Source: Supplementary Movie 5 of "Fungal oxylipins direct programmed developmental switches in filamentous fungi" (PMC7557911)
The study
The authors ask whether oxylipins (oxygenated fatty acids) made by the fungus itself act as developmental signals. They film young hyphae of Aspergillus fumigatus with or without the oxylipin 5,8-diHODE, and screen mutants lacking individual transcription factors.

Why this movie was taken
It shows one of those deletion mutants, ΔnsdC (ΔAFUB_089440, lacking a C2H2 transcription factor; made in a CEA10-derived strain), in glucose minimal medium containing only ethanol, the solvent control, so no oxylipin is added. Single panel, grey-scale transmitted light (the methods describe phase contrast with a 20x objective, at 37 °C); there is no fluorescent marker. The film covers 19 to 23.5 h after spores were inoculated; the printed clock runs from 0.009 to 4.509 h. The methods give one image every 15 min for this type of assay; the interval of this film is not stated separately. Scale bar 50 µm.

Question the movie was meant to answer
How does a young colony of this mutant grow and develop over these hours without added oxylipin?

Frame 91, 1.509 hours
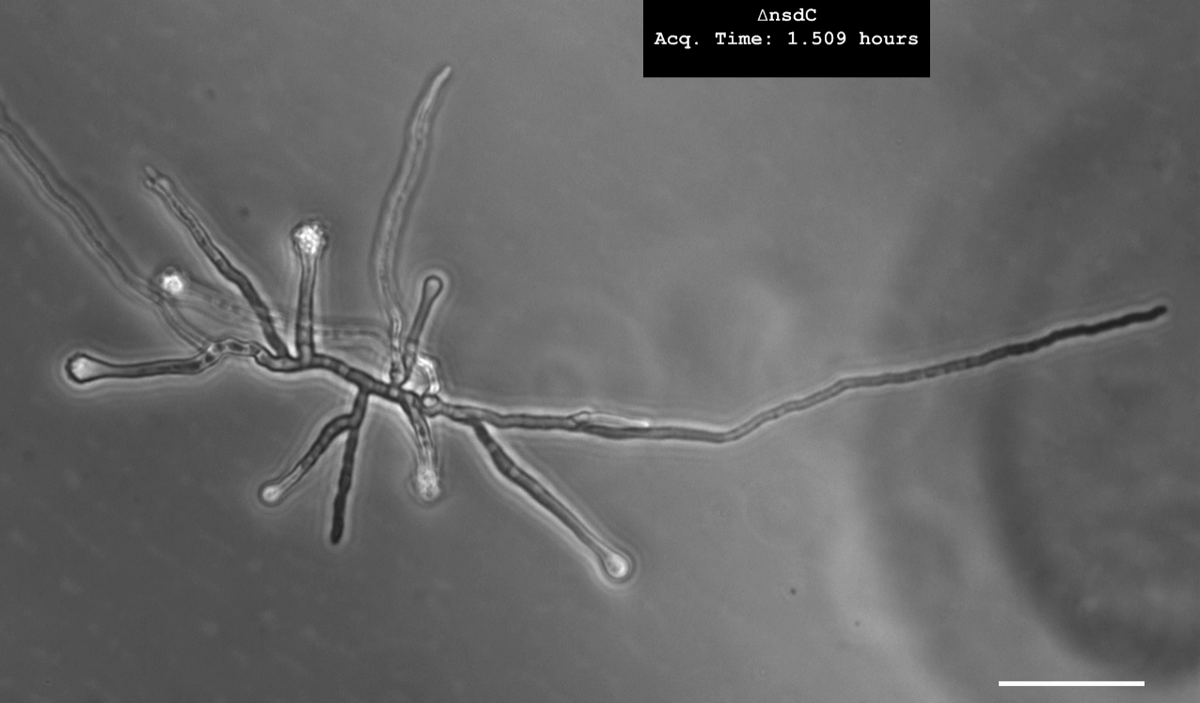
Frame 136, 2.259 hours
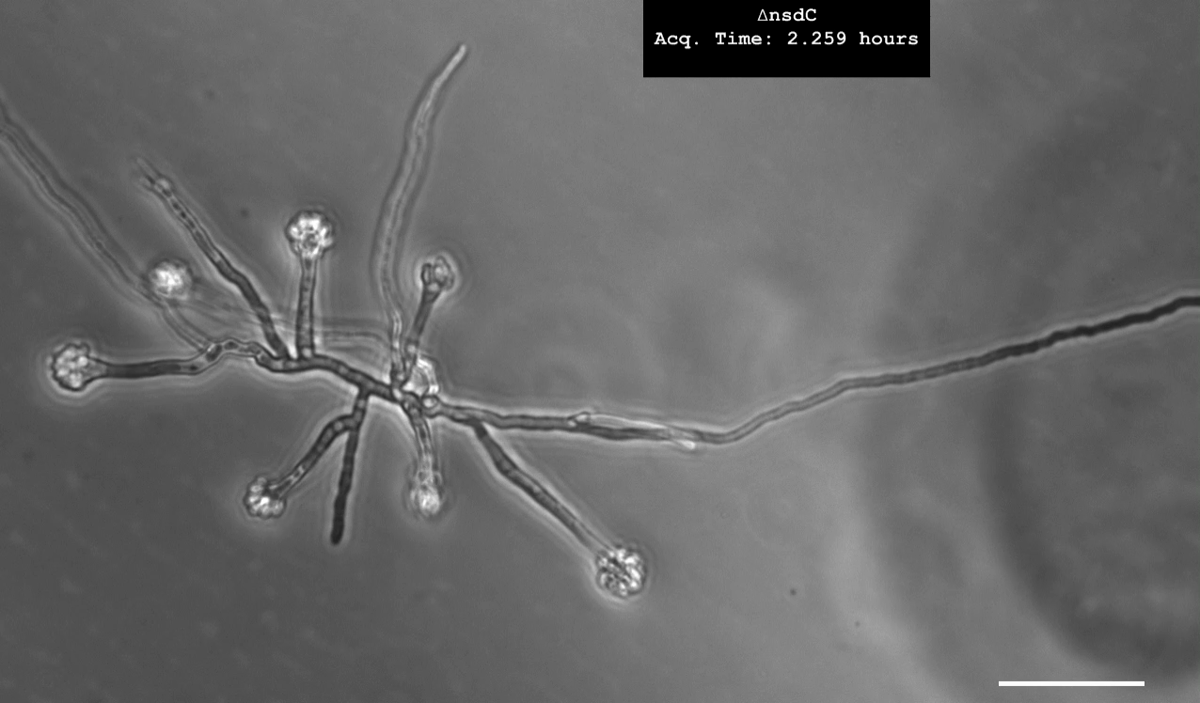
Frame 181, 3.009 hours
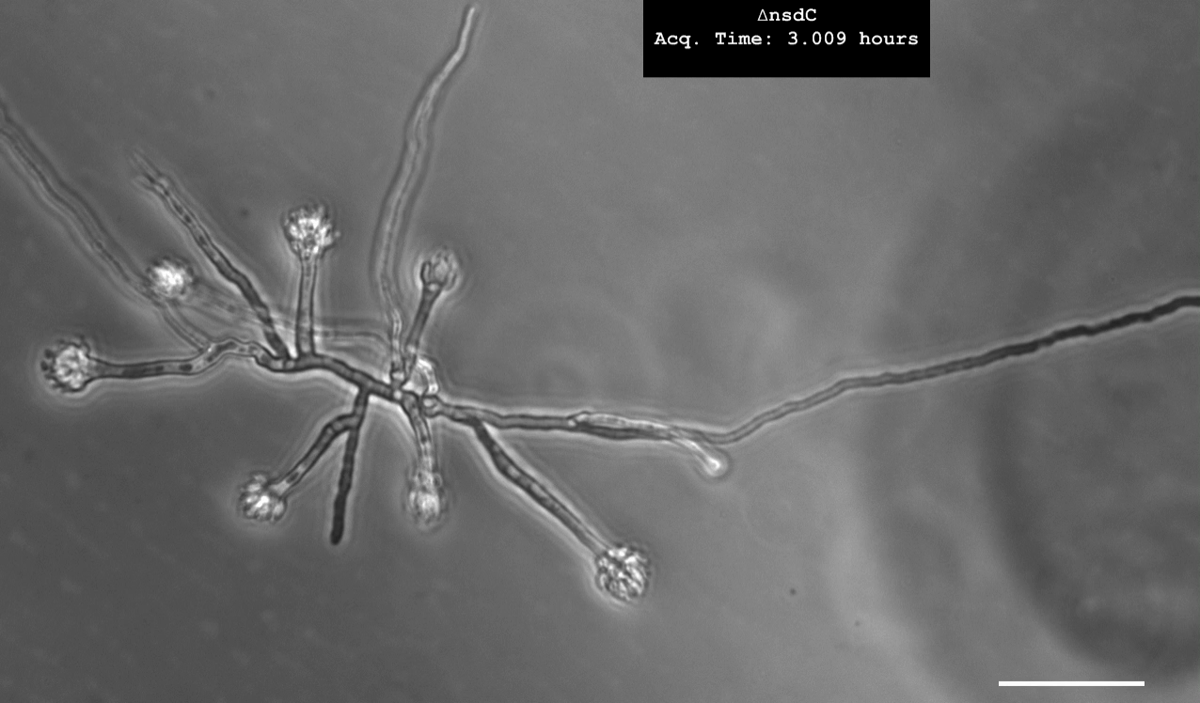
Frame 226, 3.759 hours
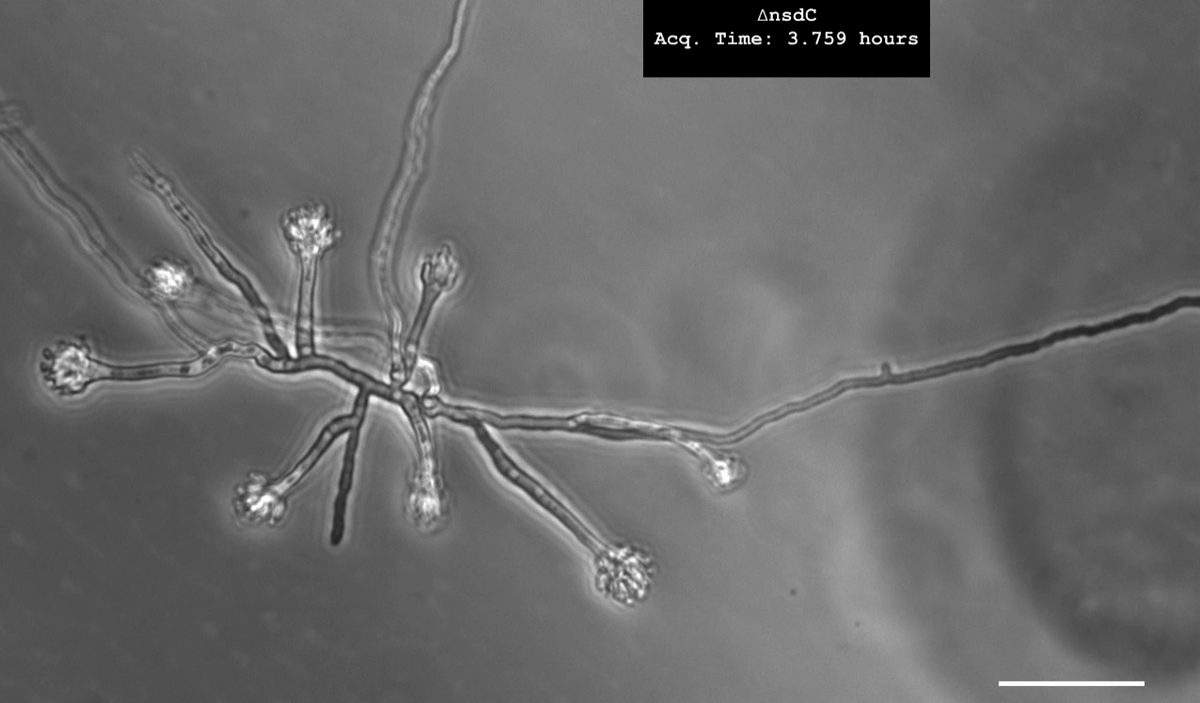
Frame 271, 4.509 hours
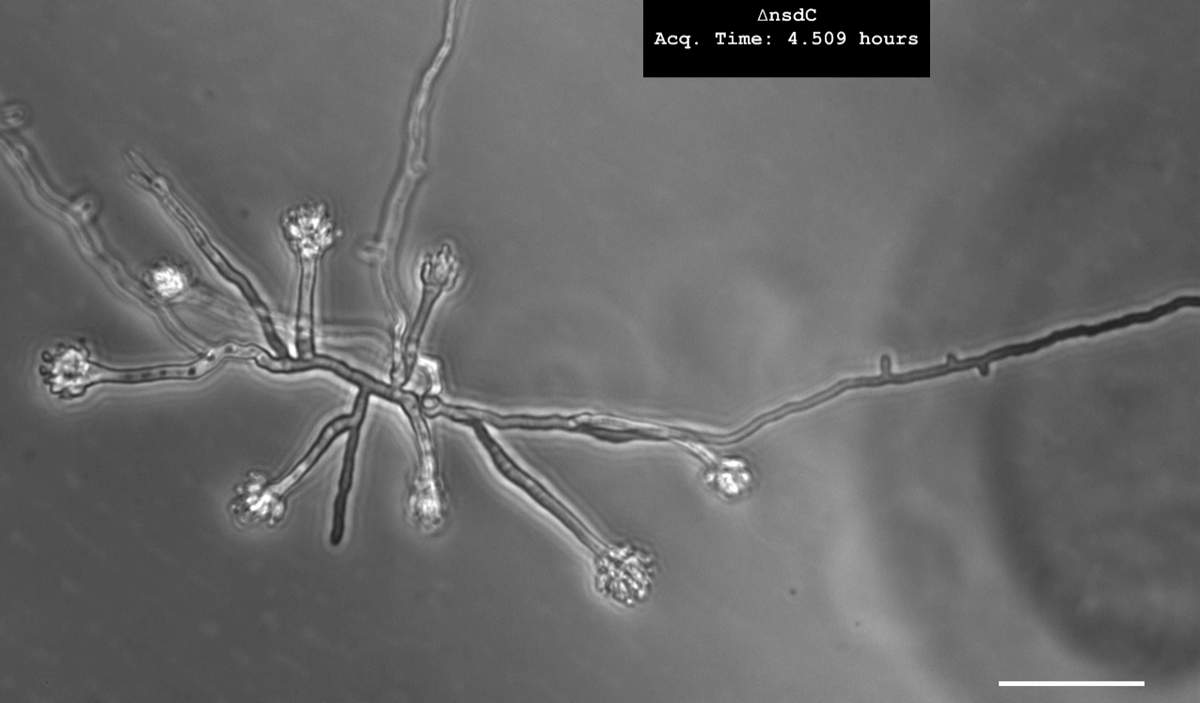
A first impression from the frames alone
Two prongs form on an almost unswollen apex at the same time as phialides form elsewhere. Seen: this slow lateral barely swells, then shows two thin prongs between 1.259 and 1.509 h, the same step in which the upright head becomes bumpy. The prongs reach about 10 µm and never become a head. Inference: it may be a minimal conidiophore with two phialide-like cells, meaning that phialide initiation can proceed without a full vesicle and that swelling and multi-site polarity are separable. Dichotomous splitting of a hypha is the main alternative, but arrest at about 10 µm is unlike the colony's fast branches.

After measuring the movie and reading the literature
A tiny spore head with two visible prongs
In one colony of a mould mutant that makes spore heads too early, one of about nine side branches made only a small swelling at its tip and then grew two visible finger-like projections in the same 15 minutes that neighbouring branches began full spore heads, so it is probably a stunted spore head, though no marker was available to prove it.

What cannot be tested comes first. The film has no marker, septum stain or second ΔnsdC colony, so whether the prongs are phialides, and whether loss of nsdC causes the reduced form, is inference from one tip among about nine laterals in one colony.

The fork itself is real. The movie contains 19 distinct images 15 minutes apart. The long upper-left lateral sped up and then slowed, from 13 to 4 µm/h, rounded up at its tip, and between 1.259 and 1.509 h put out two prongs that persist in every later image. Three of five inspected neighbouring heads turn bumpy in the same step, one only faintly, and two follow one step later. Another lateral makes its head about two hours later, which speaks against a strict common clock.

Two parts of the first description need correcting. The apex is not almost unswollen: it carries a bulb 6.5-6.7 µm wide on a neck of about 4 µm. That is smaller than three of four measured neighbours, but not narrower than the small head (5.5 µm), which still formed many phialides. Nor do the prongs stop: after fast emergence the upper creeps at about 1.4-1.9 µm/h to about 12 µm beyond the bulb, the lower to about 8 µm. The leading hypha moves at about 27 µm/h.

A reduced conidiophore fits best (about 0.8): bulb first, timing with other heads, narrow width, slow growth. Against it, no conidia appear, and the upper prong is long and still lengthening when the right head has nearly stopped enlarging. Hyphal tip splitting remains possible (about 0.13). A third projection pointing at the lens could be hidden. The proposed lesson, that phialides start without a vesicle and that swelling and multi-site polarity separate, is not supported, because a vesicle is there.

The other four movies are wild type at 15-20 h with no heads in the frames viewed, so neither repeat nor absence is testable.

The paper says only that conidiophores develop rapidly in this mutant; the figures and supplement checked do not show head morphology. The nearest known result is that gel-embedded A. fumigatus conidiophores vary in vesicle size and phialide number and have slowly elongating phialides. A. flavus ΔnsdC is reported to have few phialides, and A. fumigatus ΔnsdC to conidiate in liquid. What is left as new is one time-resolved example of an extreme reduced head. Counting phialides per vesicle in mutant and parent, with a septum stain, would settle it.

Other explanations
1) Dichotomous tip splitting of a vegetative hypha (about 0.13). For: two prongs, still elongating, no conidia, longer than neighbouring phialides. Against: preceding bulb, growth at under a tenth of the leading-hypha speed, timing with heads.
2) Stressed apex re-growing after swelling (about 0.06). For: the mutant has altered wall staining. Against: no visible loss of contents; timing with heads.
3) Optical, splice or drift artefact (<0.01): seen in 13 separate images after drift correction.
Overlapping qualifier, not exclusive with the best explanation: a head with more than two phialides of which only two are in focus (about 0.25). For: focus lost outward, bright/dark spot on the bulb that could be an axial projection. Against: the out-of-focus axial head still looks like a crown.

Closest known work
Nearest: PMC3764054 (opened at keyword passages): A. fumigatus Af293 gel-embedded conidiophores vary in stalk thickness, vesicle size and number of phialides (its Fig. 2C-E); phialides elongate apically, unbranched and slowly (about 70 µm in 72 h). Same: variable small heads, slow long phialides. Differs: wild type in agar; the passages mention no two-phialide head or common onset. Its figure was not seen.
PMC7711526 (opened): cites Cary et al. for A. flavus ΔnsdC/ΔnsdD with short stalk and few phialides; its own ΔmpkB is similar. Same gene family and direction, other species. Cary paper not opened.
PMC8545099 (opened): A. fumigatus ΔnsdC makes conidiophores and conidia in liquid, brlA 25x up. No reduced head in the passages read.
PMC4758643 (opened): ΔracA leaves vesicles without phialides, the opposite separation.
PMC8306900 (opened): terminal bulges / microcycle conidiation in A. nidulans under micafungin; not paired prongs.
PMC4929475 (opened): early conidiophores in A. nidulans ΔnsdD ΔvosA; no matching morphology in the passages.
Left as new: one time-resolved example of a head with two visible phialide-like cells in A. fumigatus ΔnsdC.

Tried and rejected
Automated head radii for upright, small and left heads were contaminated by halos, fringes or stalks and are not used; right is used only from 1.759 h. The first width routine failed on the right head; the revised one gave it a single value (8.3 µm), left out of the comparison. Prong-length dips (e.g. 8.7 µm at 2.509 h) are contrast dropouts, since the profile shows signal beyond them. First head crops were misplaced and redone. My first draft said the lateral slowed steadily; the measured speeds rise from 9 to 13 µm/h, then fall to 4. Literature searches for two-phialide or vesicle-less heads gave no direct match.

